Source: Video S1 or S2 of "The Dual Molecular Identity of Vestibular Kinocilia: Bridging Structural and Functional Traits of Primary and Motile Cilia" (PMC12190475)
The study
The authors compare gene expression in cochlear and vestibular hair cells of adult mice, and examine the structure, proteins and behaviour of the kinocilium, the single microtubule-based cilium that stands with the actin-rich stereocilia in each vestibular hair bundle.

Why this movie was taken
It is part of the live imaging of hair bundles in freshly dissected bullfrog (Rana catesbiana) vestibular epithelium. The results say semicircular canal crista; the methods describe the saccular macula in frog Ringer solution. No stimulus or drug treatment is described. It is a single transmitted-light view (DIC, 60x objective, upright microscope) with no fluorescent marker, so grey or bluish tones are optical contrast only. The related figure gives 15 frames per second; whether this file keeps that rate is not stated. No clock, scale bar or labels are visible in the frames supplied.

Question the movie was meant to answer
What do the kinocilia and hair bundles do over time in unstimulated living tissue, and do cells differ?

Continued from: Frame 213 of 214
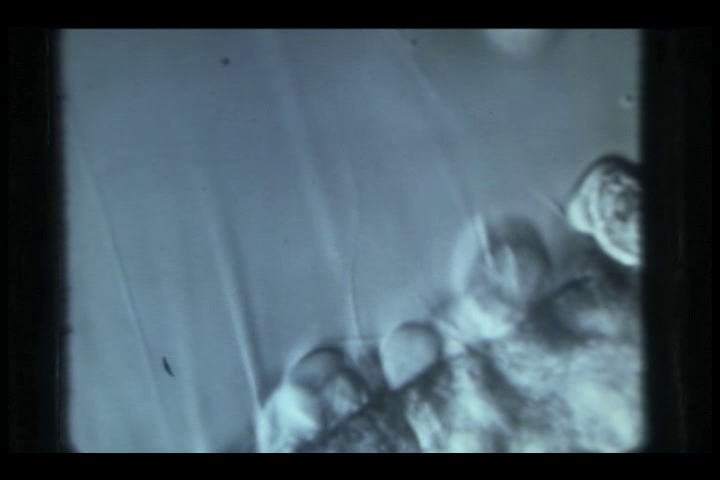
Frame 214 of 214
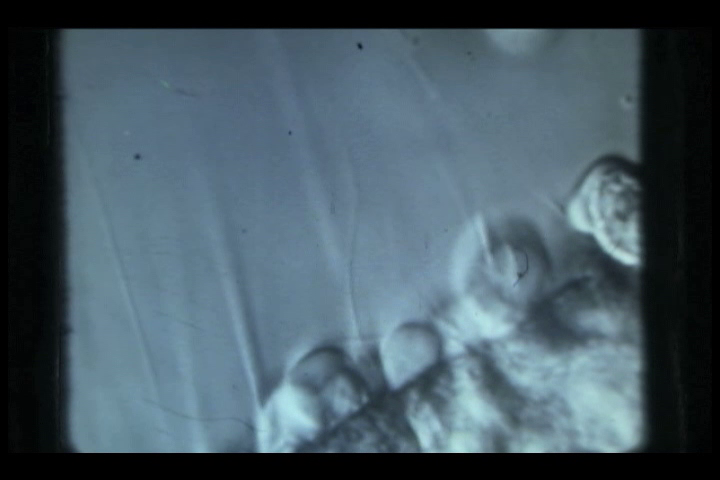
The beating hair cell keeps its kinocilium in the S-curve through this last single-frame step (about 0.07 s if the file runs at 15 frames per second), its outline sharpening with hardly any change in position. The shaft still rises from the gap between the two smaller domes, its lower part leaning toward the long processes and its upper part curving back. Earlier S-curves drifted slowly outward into the next stroke, so this is more likely slow motion than a true rest, perhaps while opposing dynein forces and the axoneme's elasticity nearly balance. The film ends before the next bow.

The spikes by the large dome keep their shape, as they have throughout, and the long processes have done no more than sway slightly. The dark curved threads near the tissue appear only in this frame, so they are film dirt and not cilia. Whether the quiet cells lack motor activity or are merely stiffer or damaged remains open.

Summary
Each vestibular hair cell carries a bundle of actin-filled stereocilia and one microtubule-based kinocilium, which normally couples the bundle to the overlying cupula or otolithic membrane. Deflection toward the kinocilium opens transduction channels. In this dissected epithelium, one hair cell swings a thin process, probably its kinocilium, through about ten beats in the whole film (214 frames, about 14 s if 15 frames per second holds).

Each cycle starts from a near-upright S-curve that drifts outward, leaves focus, and reappears bowed strongly toward the long processes. The lower shaft then turns back while the upper shaft moves outward for another four to six frames. The shaft next flicks to a faint line past upright and re-forms the S-curve. Like phases recur about 20–21 frames apart, ranging from 18 to 24 (1.2–1.6 s), or roughly 0.7 beats per second. The sweep from full bow to past upright can take two frames (about 0.13 s, frames 145–147). Every fifth frame or so repeats the one before, so fine timing is limited and the true frame rate uncertain. Dynein sliding axonemal doublets is the likeliest motor, but a bundle rocking a passive shaft is not excluded. The spikes by the large dome do not move with the beat, and the domes, probably blebs, stayed much the same.

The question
The movie answers partly. It shows clearly that one process beats repeatedly without any described stimulus: bowed in frames 1 and 141, past upright in frames 62 and 190, and S-curved in frames 31, 151 and 214. No other visible process swings comparably, so cells differ. The neighbours are not all still, however. A slender process high on the dome side sways by about a tenth of the shaft's excursion in every beat, in the opposite sense, and the upper part of the nearest thick process sways less. This could be coupling through the fluid or through unseen links, or weak activity of their own. Flow imposed from outside is an unlikely cause of the main beat, because one shaft moves so much more and the spikes do not follow.

It does not show why cells differ: the quiet processes may be whole bundles, stiffer, damaged or without motor activity. Stereocilia at the beating cell's base are unresolved, so small bundle oscillations and effects on transduction remain unknown. One strongly beating cell gives no estimate of how common this is.

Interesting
First, the stroke is uneven: slow outward bowing, then a fast return that passes upright in nearly every beat (for example frames 25, 62, 107, 127, 147, 165, 189 and 209). Passive recoil should not overshoot in viscous fluid, so opposing dyneins may pull it back. Confidence is moderate, because the resting position is unknown and the line is faint. High-speed, multi-plane imaging with a dynein inhibitor would test this.

Second, the base leads: the lower shaft reverses about 0.3–0.4 s before the upper shaft (for example frames 76 and 81), above a pale segment that stays put. That fits a bend travelling from base to tip, as in motile cilia, rather than activity confined to the base. Confidence is fairly high for the lag and low for its cause, since drag on a shaft rocked at its base would also delay the tip. Waveform tracing compared with a passive elastic model, and dynein immunolabelling along the kinocilium, would help.

Third, the slender neighbour moves in step with the beat. If fluid carries this signal, one beating kinocilium might disturb other bundles. Stopping the beating shaft, or tracking beads in the bath, would separate flow, tethering and a second weak beater.

Fourth, the beating cell sits between probable blebs, so dissection may have unloaded its kinocilium or altered its calcium or ATP. This is a guess. Imaging with the cupula intact, varying calcium and measuring transduction current during beats would show whether beating is physiological and gates channels.

